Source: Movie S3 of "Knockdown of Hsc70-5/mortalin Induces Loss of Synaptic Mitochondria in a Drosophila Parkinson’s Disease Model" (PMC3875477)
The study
The authors use RNAi to lower Mortalin (Hsc70-5), a mitochondrial chaperone linked to Parkinson's disease, in Drosophila, and examine behaviour, neuromuscular junctions and mitochondria in larvae and adults.

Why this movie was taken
It is the control for a larval crawling comparison. It films a 4-day-old third-instar (L3) larva of genotype elav>white-RNAi, raised at 29°C: the pan-neuronal driver elav-GAL4 expresses an RNAi against the white gene, used as negative control. The companion movie shows a larva with mortalin RNAi (elav>mortGD). This is a single-panel colour movie without a described fluorescent marker; the frames look like a side view along a surface, with black bands above and below. The larva is absent from the first frame and is at the right edge in the last. No clock, scale bar or label is visible; frame interval, playback speed and crawling surface are not stated.

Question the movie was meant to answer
How does a control larva move and hold its body at rest and while crawling, for comparison with a mortalin-knockdown larva?

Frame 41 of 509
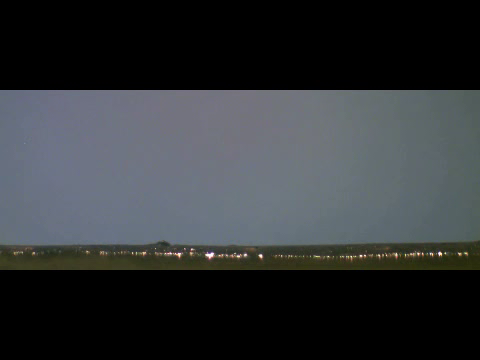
The system is the locomotor circuit of a third-instar Drosophila larva. Motor neurons in the ventral nerve cord send axons to segmentally repeated body-wall muscles and release glutamate at their neuromuscular junctions. From other work, forward crawling is a wave of contraction that passes from tail to head: central circuits time the segments, proprioceptors in the body wall speed the wave along, and muscles squeeze a fluid-filled body that acts as a hydrostatic skeleton. Mouth hooks and ventral denticle belts give grip. Resting posture depends on the same muscles, through their tone and internal pressure.

Synapses far from the cell body need local mitochondria for ATP and calcium buffering, and Mortalin helps import and fold mitochondrial proteins. Here, elav-GAL4 instead drives RNAi against white, best known for its role in eye pigmentation, so neurons carry the driver and RNAi load with Mortalin untargeted. Rearing at 29°C generally strengthens GAL4 activity. This animal therefore sets the baseline for crawling and posture, and the side view should show whether the body lies flat or lifts.

No larva is on the surface yet; the small dark mound shows no recognisable larval segments or head. This frame therefore says nothing about motor output.

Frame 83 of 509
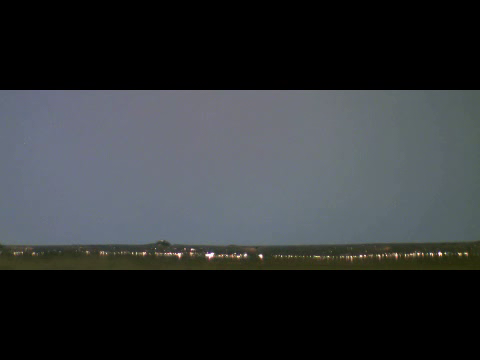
The larva has probably just reached the edge of the filmed surface, but its motor system still can't be read. A small dark rise appears in the current frame at the margin opposite the one where the animal is found at the end of the movie, and the surface there was flat before. This would fit the front tip of a larva crawling in. In other work, the head segments are the first to arrive because each forward wave ends with the head extending and the mouth hooks taking a new hold. That is a guess here, since no segments, mouth hooks or contraction can be made out.

The mound on the surface has kept its place and shape throughout, which strengthens the view that it is not a larva. Posture and wave timing remain unknown until more of the body is in view.

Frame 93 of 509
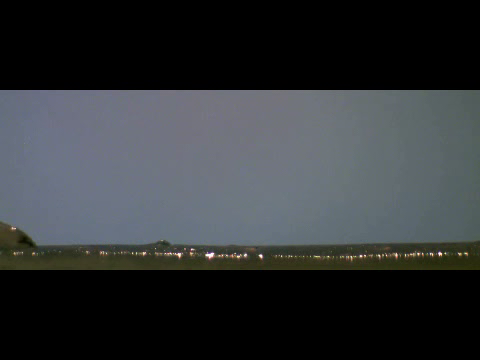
The larva crawls in head first, which confirms that the earlier rise was its front end. Its head advances in steps. A blunt, rounded tip appears, stays the same for several frames, then reaches forward as a longer, tapered snout with the taller body behind it. This fits the end of a forward wave: from other work, contraction of the segments behind raises pressure in the body fluid and pushes out the relaxed head, and the mouth hooks then take hold. The dark patch near the tip is probably the sclerotised mouth hooks and feeding skeleton showing through the translucent cuticle.

The blunt phase could be the head drawn in between strokes, although repeated video frames could also produce such a still hold, so it can't be used to time the wave. The snout slopes down to the surface rather than lifting, giving a first view of control head posture. The wave itself, in the trunk, is still out of view.

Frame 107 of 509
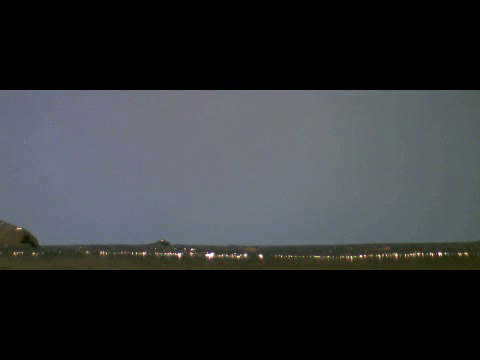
The larva pushes its front end only slightly farther onto the surface, with the snout still bent down against it. The tip gains a little ground in one small step, and the profile behind it becomes fuller and steeper. The dark patch, probably the mouth hooks and feeding skeleton, moves forward with the head. One guess is that the mouth hooks now hold while the segments behind close up on them, but without the trunk in view, this can't be told from the tail end of the earlier extension.

On either side of that step the head is unchanged for several frames. The repeat of this pattern makes duplicated video frames more likely, so my earlier "advances in steps" should not be taken as the larva's own stride rhythm. Control head posture remains low, with no lifting.

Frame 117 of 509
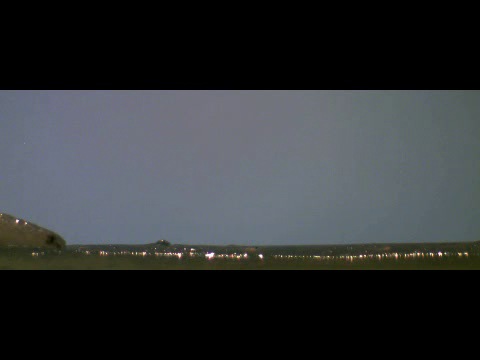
The larva keeps crawling forward, and the body behind its head now follows onto the surface. The head first gains a little ground and the front looks full and blunt. It then moves ahead by about one and a half times as much, and the profile becomes a long, even slope from a taller trunk down to the tip. This fits another forward push, with body fluid probably driven into the relaxing front segments as those behind contract. Simple transport of a wedge-shaped front into view would look similar, and no contraction wave or segment boundary can be followed.

The dark patch, probably the mouth hooks and feeding skeleton, travels with the head but now sits slightly farther behind the tip. That could be a retraction of the mouthparts or a small head turn. Between the two moves nothing changes, again consistent with repeated frames. The control head stays down and the visible underside rests against the surface.

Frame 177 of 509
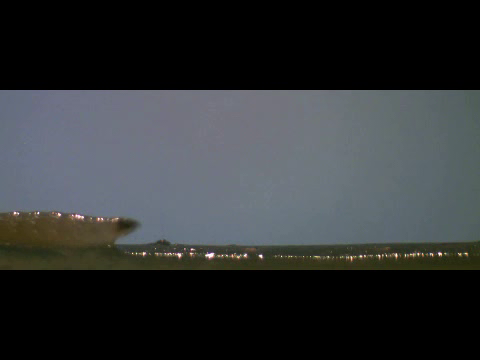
The larva interrupts its crawl to tuck its head, then frees the head from the surface and holds it forward in the air. First it advances with the snout bent down and the front high and rounded. Around frames 148–156 the head bends sharply downward, its tip drawn back by about 6% of a body length and its mouthparts at or below the near edge of the surface. Ventral muscles of the front segments probably flex it, either to work the mouth hooks into the surface or as a turn toward the viewer; a side view can't separate these. The tip then regains its earlier place, so the head makes almost no headway for several views.

Next the back becomes nearly level, the head points ahead as a tapered cone, and the underside touches down only behind it. The tip is now about a sixth of a body length farther on. Dorsal muscles of the front segments probably raise the head while body-fluid pressure stiffens it. This could be the swing before a new mouth-hook hold or a sensory search, since the head tip carries smell and taste organs; the preceding tuck leaves both open.

The dark mouthpart patch alternated between lying at the tip and sitting farther back, so repeated protraction and retraction are likely, along with the head bending.

My "no lifting" description of control posture held only for the earlier crawl: this larva can lift and support its front end.

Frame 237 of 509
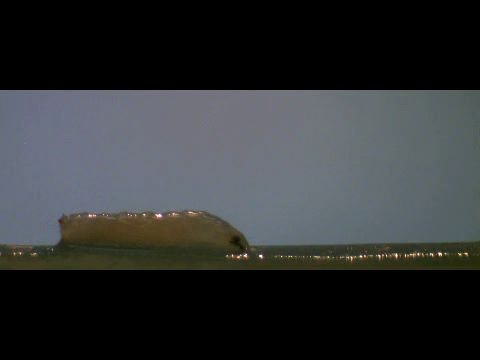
The control larva now shows its whole body, and the two halves of the crawl can be separated. First the head holds against the surface while the tail moves up, so the body shortens by about 6% and its tallest part shifts from mid-trunk toward the front. Then the head reaches forward by about a seventh of body length, faster than the tail follows, and the body lengthens again. The cycle then repeats: both ends advance as the trunk humps, and the head holds once more while the tail comes up, shortening the body by about 5% and leaving a level back with a full shoulder. This fits tail-to-head contraction waves that push body fluid forward while the mouth hooks anchor, although no single segment's contraction can be followed. Because the tail advances during these head holds, they are real and not repeated frames, so stepwise head progress is at least partly stride rhythm.

The raised head had come down almost at once with little gain of ground, so the lift was brief. The front rose again slightly, blunt and blurred, as it reached the small mound, so contact with an obstacle could have prompted that second, smaller lift. Between strides, the trunk stays flat on the surface, and the blunt tail carries dark tips, probably the posterior spiracles, clear of it.

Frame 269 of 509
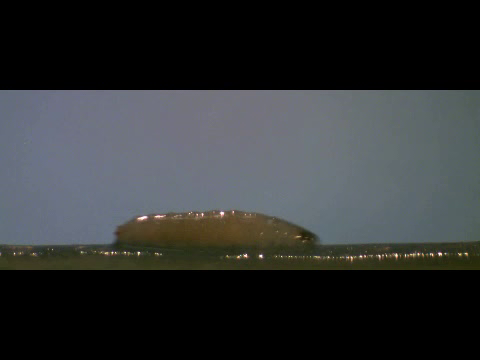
The control larva moves its tail forward by nearly a third of its body length, in what look like two forward pushes. In the first, head and tail advance together, the head about twice as far and lifted off the surface, so the body lengthens by roughly a tenth. The head then comes down and holds while the tail continues and the trunk rises toward the front. In the second push both ends advance again, with the head low.

The tail end slopes down, spiracles lowered, during each push and is blunt and raised between them, probably as its segments contract and relax. In other work, Drosophila tail, gut and head move forward together before the trunk wave follows; this fits, although the gut can't be followed. The lifted head landing ahead favours a swing before a new mouth-hook hold over a search. A lift in the second push could have been missed.

The head stays equally blurred while the body is unchanged, so this final hold is probably repeated frames, not rest.

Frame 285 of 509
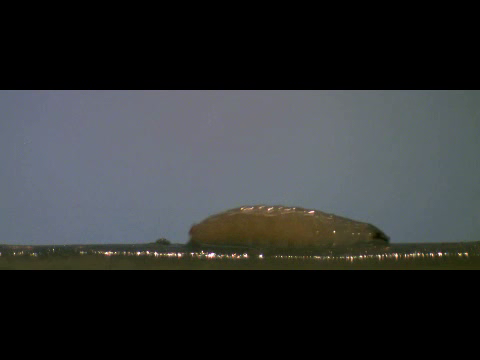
The control larva keeps up a regular forward crawl: both ends advance by more than a third of a body length. First the tail gains more than the head, the body shortens by about 5%, and the trunk humps just behind its middle with the spiracles raised. Then both ends advance about equally while the hump gives way to a level, wrinkled back, tallest toward the front, and the hindmost segments draw up into a tall, squared end with the spiracles near the level of the back. Finally the head reaches ahead, the body lengthens slightly, the tail slopes down with spiracles lowered, and the tallest part is again behind the middle.

The forward shift of bulk fits a tail-to-head wave. The squared tail appears while the front is still full, which suggests that the tail segments contract for the next wave as the previous one reaches the front. Few distinct poses are captured, so a stage could be missed. The dark mouthparts sit farther back when the bulk is forward, and at the tip once the head extends, which suggests that retraction and protraction are tied to the stride.

The mound reappears behind the larva, which has passed over or beside it without visible interruption. The head is not held clear of the surface in any view, so lifting isn't evident in every stride.

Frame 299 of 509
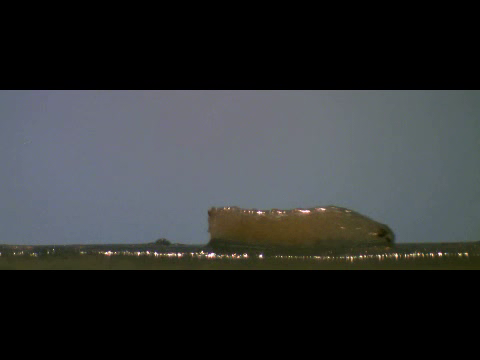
The control larva pulls its tail up for what looks like the start of another stride. The tail advances by about a tenth of body length, the head gains only about a quarter as much, and the body shortens by roughly 7%. The hindmost segments change from a low slope to a tall, squared end with the spiracles lifted to the level of the back. This fits strong contraction there: the fluid-filled body keeps its volume, so shortened segments must swell. The front third is also tall, with a shallow dip between, possibly from displaced fluid or the previous wave.

The squared tail is a repeat of the pose of a few views ago, and the tail has gained about a quarter of a body length since then, close to one stride: in other third-instar larvae a stride covers about a fifth of body length (PMC9199175). The head stays down and is blunter, with the mouthparts set back, again tying retraction to the tail's advance. The near-still head agrees only loosely with tail and head moving together. The raised, blunt tail now looks like the contracting phase that starts a stride, rather than a pause between pushes as I suggested earlier.

The change spans one step between repeated frames, so the speed of this move alone can't be read.

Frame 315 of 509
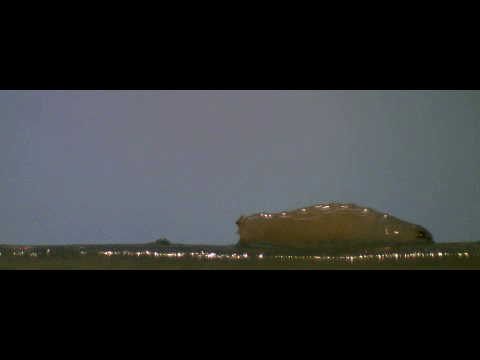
The control larva finishes one stride and begins the next. In the first change the head advances by about a fifth of body length and the tail by about an eighth, so the body lengthens by roughly 9%. The tall, squared tail sinks into a slope with the spiracles lowered, and the back becomes an even dome. This fits the hindmost segments relaxing while fluid pressure helps extend the head.

Then the head holds, with the mouthparts slightly behind the tip, while the tail gains only a little and the body shortens by about 3%. The spiracles rise again and the mid-body swells into a hump, much like the humped pose of the earlier stride. Contraction has probably moved forward from the tail, with the mouth hooks anchoring.

Because the tail is raised with the bulk already at mid-body, this posture isn't confined to the start of a stride, as I suggested last time. The head stays low. Each pose spans repeated frames, so the wave's passage is inferred.

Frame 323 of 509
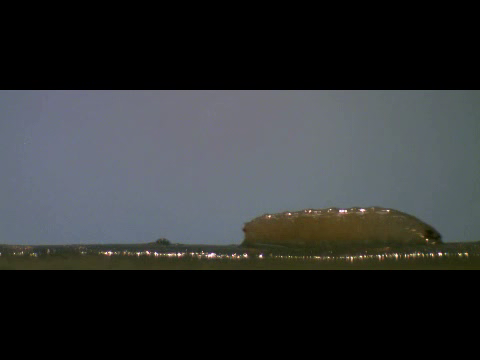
The control larva carries its stride forward, with the bulk of the body moving from mid-trunk into the front third. The mid-body hump flattens into a long, level back with regularly spaced ridges, probably segmental folds, and the shoulder behind the head becomes full and steep. Head and tail each gain only about 4% of body length, so overall length barely changes. The main change is therefore internal redistribution, which fits a contraction wave moving headward as the segments behind it relax. Fluid pushed ahead of the wave could also swell the front, and the profile alone can't separate the two.

The spiracles drop and the tail end rounds off, consistent with relaxing hind segments. The hump-then-level-back order matches the earlier stride, supporting a repeated motor pattern, although the spiracles' timing may vary. The head stays low and has not yet made its long reach.

The change falls in a single step and identical frames follow, so neither wave speed nor a real pause can be read.

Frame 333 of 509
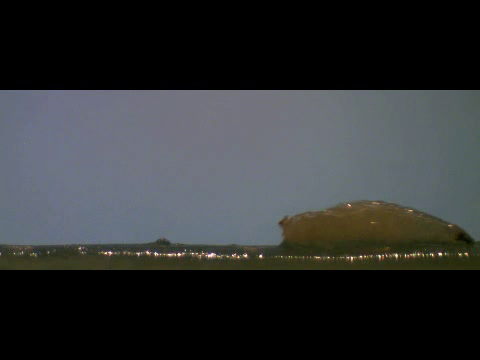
The control larva makes the head reach that was missing last time, then starts another stride. First the head advances by about 12% of body length and the tail by about 8%; the body lengthens slightly, the full shoulder slopes down into a low snout, and the mouthparts lie at the tip. This fits the front segments extending under fluid pressure as the wave ends.

Then the tail gains about 10% and the head only about half as much, so the body shortens by roughly 5%. The spiracles rise and the trunk bulges into a tall hump near its middle, probably because segments shortening around a fixed fluid volume must swell. The head stays down, consistent with mouth-hook anchoring.

This is at least the fourth humped pose with raised spiracles since the whole body came into view, strengthening the case for a repeated motor cycle. Since the last one, the animal has gained about a fifth of its length, a plausible stride; the earlier ones lay a little under half a length apart, which fits two strides each. Other third-instar larvae also gain about a fifth of body length per stride (PMC9199175). An uncaptured stage can't be excluded, and the wave's own speed remains unreadable between repeated frames.

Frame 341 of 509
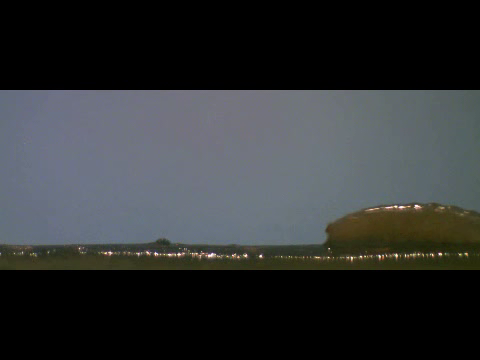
The control larva drives its hind body forward again, and its head leaves the filmed stretch of surface. The tail advances by about a quarter of a body length, slightly more than the roughly one-fifth between the last two humped poses. This move therefore probably spans most of a stride or a whole one, with the intermediate stages uncaptured.

The peaked hump gives way to a broader, smoother back, tallest slightly farther ahead of the tail than before. The spiracles drop but stay clear of the surface, and the tail end remains blunt. This would fit hind segments partly relaxing while the contraction moves headward, but a fresh tail contraction in the next stride could look similar.

The trunk is still tall where it leaves view, so the head must lie well beyond. Body length, mouth-hook hold and head posture can no longer be read; only trunk and tail can be compared with the knockdown from here. The trunk still rests low on the surface.

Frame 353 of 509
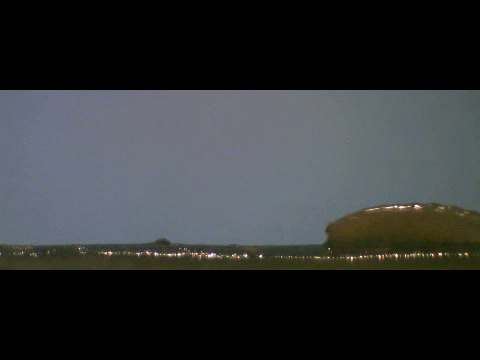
The control larva shows no visible movement over this interval: its tail keeps its place, the spiracles stay just clear of the surface, and the broad back and its folds hold the same outline. A true stop is possible, because a larva can pause between waves while muscle tone and internal pressure hold its shape. But a pause that begins partway through a stride would probably let the trunk settle a little, and none of that is seen. A repeated picture is therefore the more likely reading.

Until now a new pose has arrived about every eight frames, so this hold is what a single missing update would give. The move just before it was also about twice the usual size, so move and hold together keep close to the earlier pace, and the hold can't be taken as slowing. The posture is still useful: the visible trunk rests low along the surface. Whether the raised, blunt tail is relaxing late in a stride or contracting to start a new one stays open, as does what the out-of-view head is doing.

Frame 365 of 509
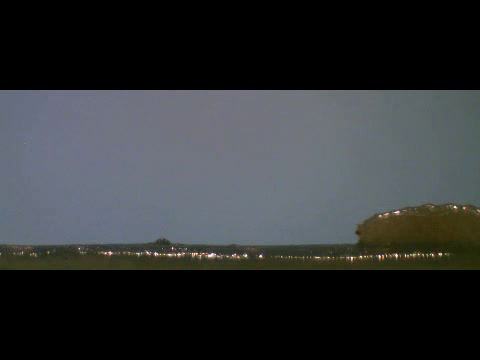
The control larva resumes visible crawling, bringing its tail forward in two nearly equal moves. In the first, the tail end becomes steeper and more squared, the spiracles project clearly at about the same height, and evenly spaced folds appear along the back. This would fit shortening hind segments buckling their cuticle. In the second, the tail gains as much again and the spiracles drop, but the tallest part of the visible trunk barely advances, so the tail closes on it and the back rises more steeply. The hind body has therefore probably shortened under a contraction moving headward, although with the front out of view, a bulge of displaced fluid could look similar.

The smeared highlights on the earlier body, beside a sharp mound, suggest that the larva was already moving, which favours repeated frames over a pause. The smooth back I described then may be partly motion blur, so the folds may not be new. The visible trunk stays low, and the long hold between these moves can't be timed.

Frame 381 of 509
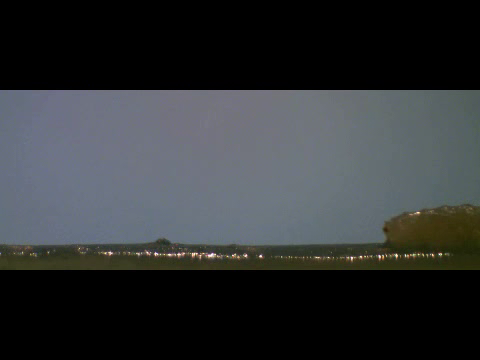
The control larva appears to start another stride and carry it forward: its tail advances in two moves, the first nearly twice as large as the second. In the first, the hindmost segments rise into a tall, squared end, the spiracles lift to near the top of the rear face, and tight folds gather on the back just ahead of them. This fits strong contraction of the tail segments, and the pose resembles the earlier start-of-stride posture, when the head was still in view.

In the second move, the spiracles sink partway, the tail rounds off, and folds show over a longer stretch of back. The tail muscles are probably relaxing while shortening spreads headward, although the smoother back before may have been partly blurred.

The raised-then-lowered spiracle sequence repeats that of the previous two moves, which supports a continuing rhythmic cycle. The head is out of view, so anchoring and body length can't be checked, and repeated frames hide the speed. The visible trunk stays low on the surface.

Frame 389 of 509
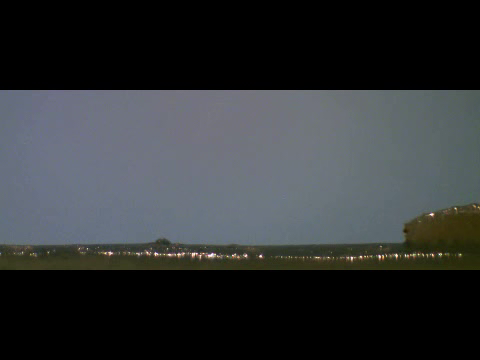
The control larva brings its tail forward once more, by about half the height of its visible trunk, and continues the forward crawl. The spiracles stay at almost the same mid-height on the steep rear face, but the back changes: the humped, level stretch gives way to a more even rise, with the tallest visible part now at or beyond the point where the trunk leaves view. This fits shortening and displaced body fluid having moved headward while the hind segments catch up, as in earlier strides when the whole body could be seen.

The alternative is that a whole stride passed uncaptured and the tail is again partway through its cycle. Unlike the previous moves, the spiracles neither rise nor sink clearly, so they don't settle the phase. The advance falls in a single step between unchanging frames, probably repeats, so neither its speed nor a pause can be read. The trunk still lies low along the surface.

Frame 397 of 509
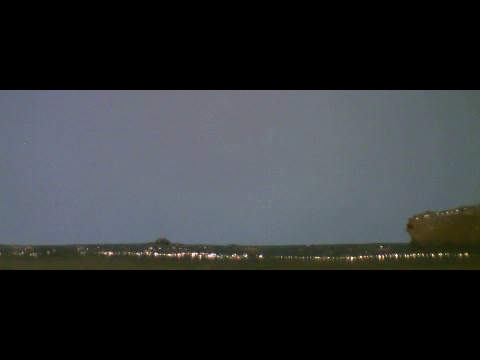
The control larva appears to begin another tail contraction. Its tail advances only slightly, roughly a tenth of the visible trunk's height, but its shape changes clearly: the rounded slope above the spiracles becomes a taller, squared end, the spiracles rise and project backward, and the underside draws forward beneath them. Close-set folds appear on the back just ahead. This fits hind segments shortening around a nearly fixed fluid volume, with their underside being pulled up to take a new hold.

Farther forward, the visible back becomes slightly lower and flatter, as if the previous bulge had passed headward or relaxed. The pose resembles the earlier start-of-stride tail, which supports the last note's view that the hind body was then catching up late in a stride. It isn't decisive, because raised spiracles have also accompanied a mid-body hump and the head is out of view.

The change falls in one step between repeated frames, so its speed remains unreadable. The visible trunk stays low on the surface.

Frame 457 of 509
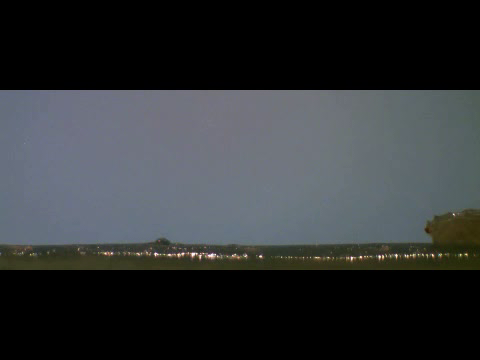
The control larva slows markedly and nearly stops. Its tail first stays in place while the visible back flattens and the spiracles drop slightly, then gains about half the trunk's height in all. Most of that comes in one move, as the spiracles lower and the back rises ahead, probably as shortening and fluid pass headward. The whole gain is only about a tenth of a body length, roughly one-seventh of what the tail covered over the same number of frames before.

The slowdown belongs to the animal: new views keep arriving at the usual rate, and they show the tail creeping, holding and bobbing slightly at the spiracles with almost no advance. In other work, larvae slow mainly by lengthening the gap between waves (PMC10409504), and they pause forward runs to sweep the head before choosing a new direction (PMC3156121). Either would fit, but the head is out of view. The trunk may sink a little into a low, smooth dome, as if muscle tone fell between waves; the drop is too slight to rely on.

At near rest, the visible trunk stays low against the surface, with the blunt tail holding its spiracles clear. The last note's tail contraction therefore led to only a modest advance, not a clear full stride.

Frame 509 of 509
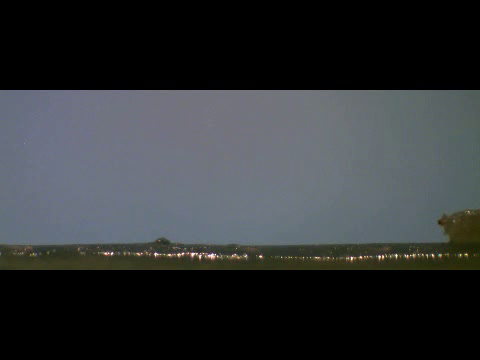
The control larva stays slow: it makes one more small forward move and then lifts its tail. The spiracles first dip slightly as the tail creeps ahead. The tail then makes one clear move, about two-thirds of a total gain of roughly 0.4 of the trunk's height, probably as hind segments complete a weak or partial stride. That total is only some 6–7% of a body length, so the pace is no faster than in the last interval and the steady crawl has not resumed.

After that the tail gains very little, but the spiracles rise by about a quarter of the trunk's height and the underside draws forward beneath them, leaving the tail tip overhanging. This fits hind segments contracting and freeing their grip at the start of another wave. A tail lift without a following wave is equally possible, because the movie ends here and the head is out of view.

The near-rest posture is best called a lull in crawling: the tail still moves by small steps, and complete rest was never shown. For comparison with the knockdown, this control supports repeated strides with a low trunk, a tail held clear and an occasional brief head lift, followed by a slow phase whose cause can't be seen.

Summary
In a third-instar larva, motor neurons in the ventral nerve cord drive segmental body-wall muscles around a fluid-filled body. From other work, forward crawling is a tail-to-head contraction wave, with the mouth hooks and denticles gripping. Here, neurons express RNAi against white, leaving Mortalin untargeted. The larva enters head first by frame 85, bends its head sharply down with almost no headway around frames 148–156, lifts it at frames 173–180, and is wholly visible from about frame 212. Through frame 333 its tail advances while its head holds, its bulk shifts headward, and its head reaches forward; body length changes by up to about 12%. Humped poses with raised spiracles recur near frames 228, 270, 308 and 332, spaced at about one or two times a fifth to a quarter of a body length; other third-instar larvae gain about a fifth per stride (PMC9199175). From frame 340 only trunk and tail remain in view. Steady crawling continues to about frame 390, then the tail slows roughly sevenfold and stays slow to the end, with one small move and a tail lift. The wave itself is inferred from shape, because a new picture arrives only about every eight frames, giving two or three poses per stride.

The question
The movie answers this partly. During crawling, the control larva makes repeated forward strides with its trunk low on the surface, its tail rising and falling, and its head mostly down, apart from brief lifts (frames 173–180 and 244–251, and a slighter one at the mound, frames 196–203). Humped and level-backed poses alternate, so "low" doesn't mean a fixed profile. Over frames 222–388 the tail covers nearly two body lengths, about 1.1% of a length per frame, or one stride in roughly 20 frames; without a known playback rate this can't be turned into seconds. Rest is poorly shown: the hold at frame 353 is probably a missed picture, and the slow phase after frame 396 shows only the hind body. The companion knockdown larva also lifts its head and tucks it under, so those postures don't by themselves mark the control. One larva gives a qualitative baseline; it can't show variation or what Mortalin loss changes.

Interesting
First, the posterior spiracles rise and fall as the larva crawls (frames 228–397). Tail contraction might lift them passively, dedicated muscles might keep these air openings clear of a wet surface, or the tail might be releasing a grip: in other work, processes at the tail press on the surface before a wave and lift as it begins (PMC11265794). The movement is clear, its purpose a guess. Calcium imaging of tail muscles and crawling on wet and dry surfaces could test this.

Second, the mouthparts sit back when the tail advances or the bulk is forward, and at the tip when the head reaches (frames 285–333). This suggests that head retraction is coupled to the trunk wave. Confidence is moderate, because few poses are captured. High-speed side imaging with head motor neurons silenced would test it.

Third, the head sometimes lifts, but not evidently in every stride. It could be a step to a new hold, a sensory search or a response to an obstacle. The lift at frames 244–251 landed where it had reached, which favours a step; the one at frames 173–180 followed a head tuck, and the slight one came at the mound. With so few poses, confidence is low. Varying odour and surface texture while scoring lifts against stride phase could separate them.

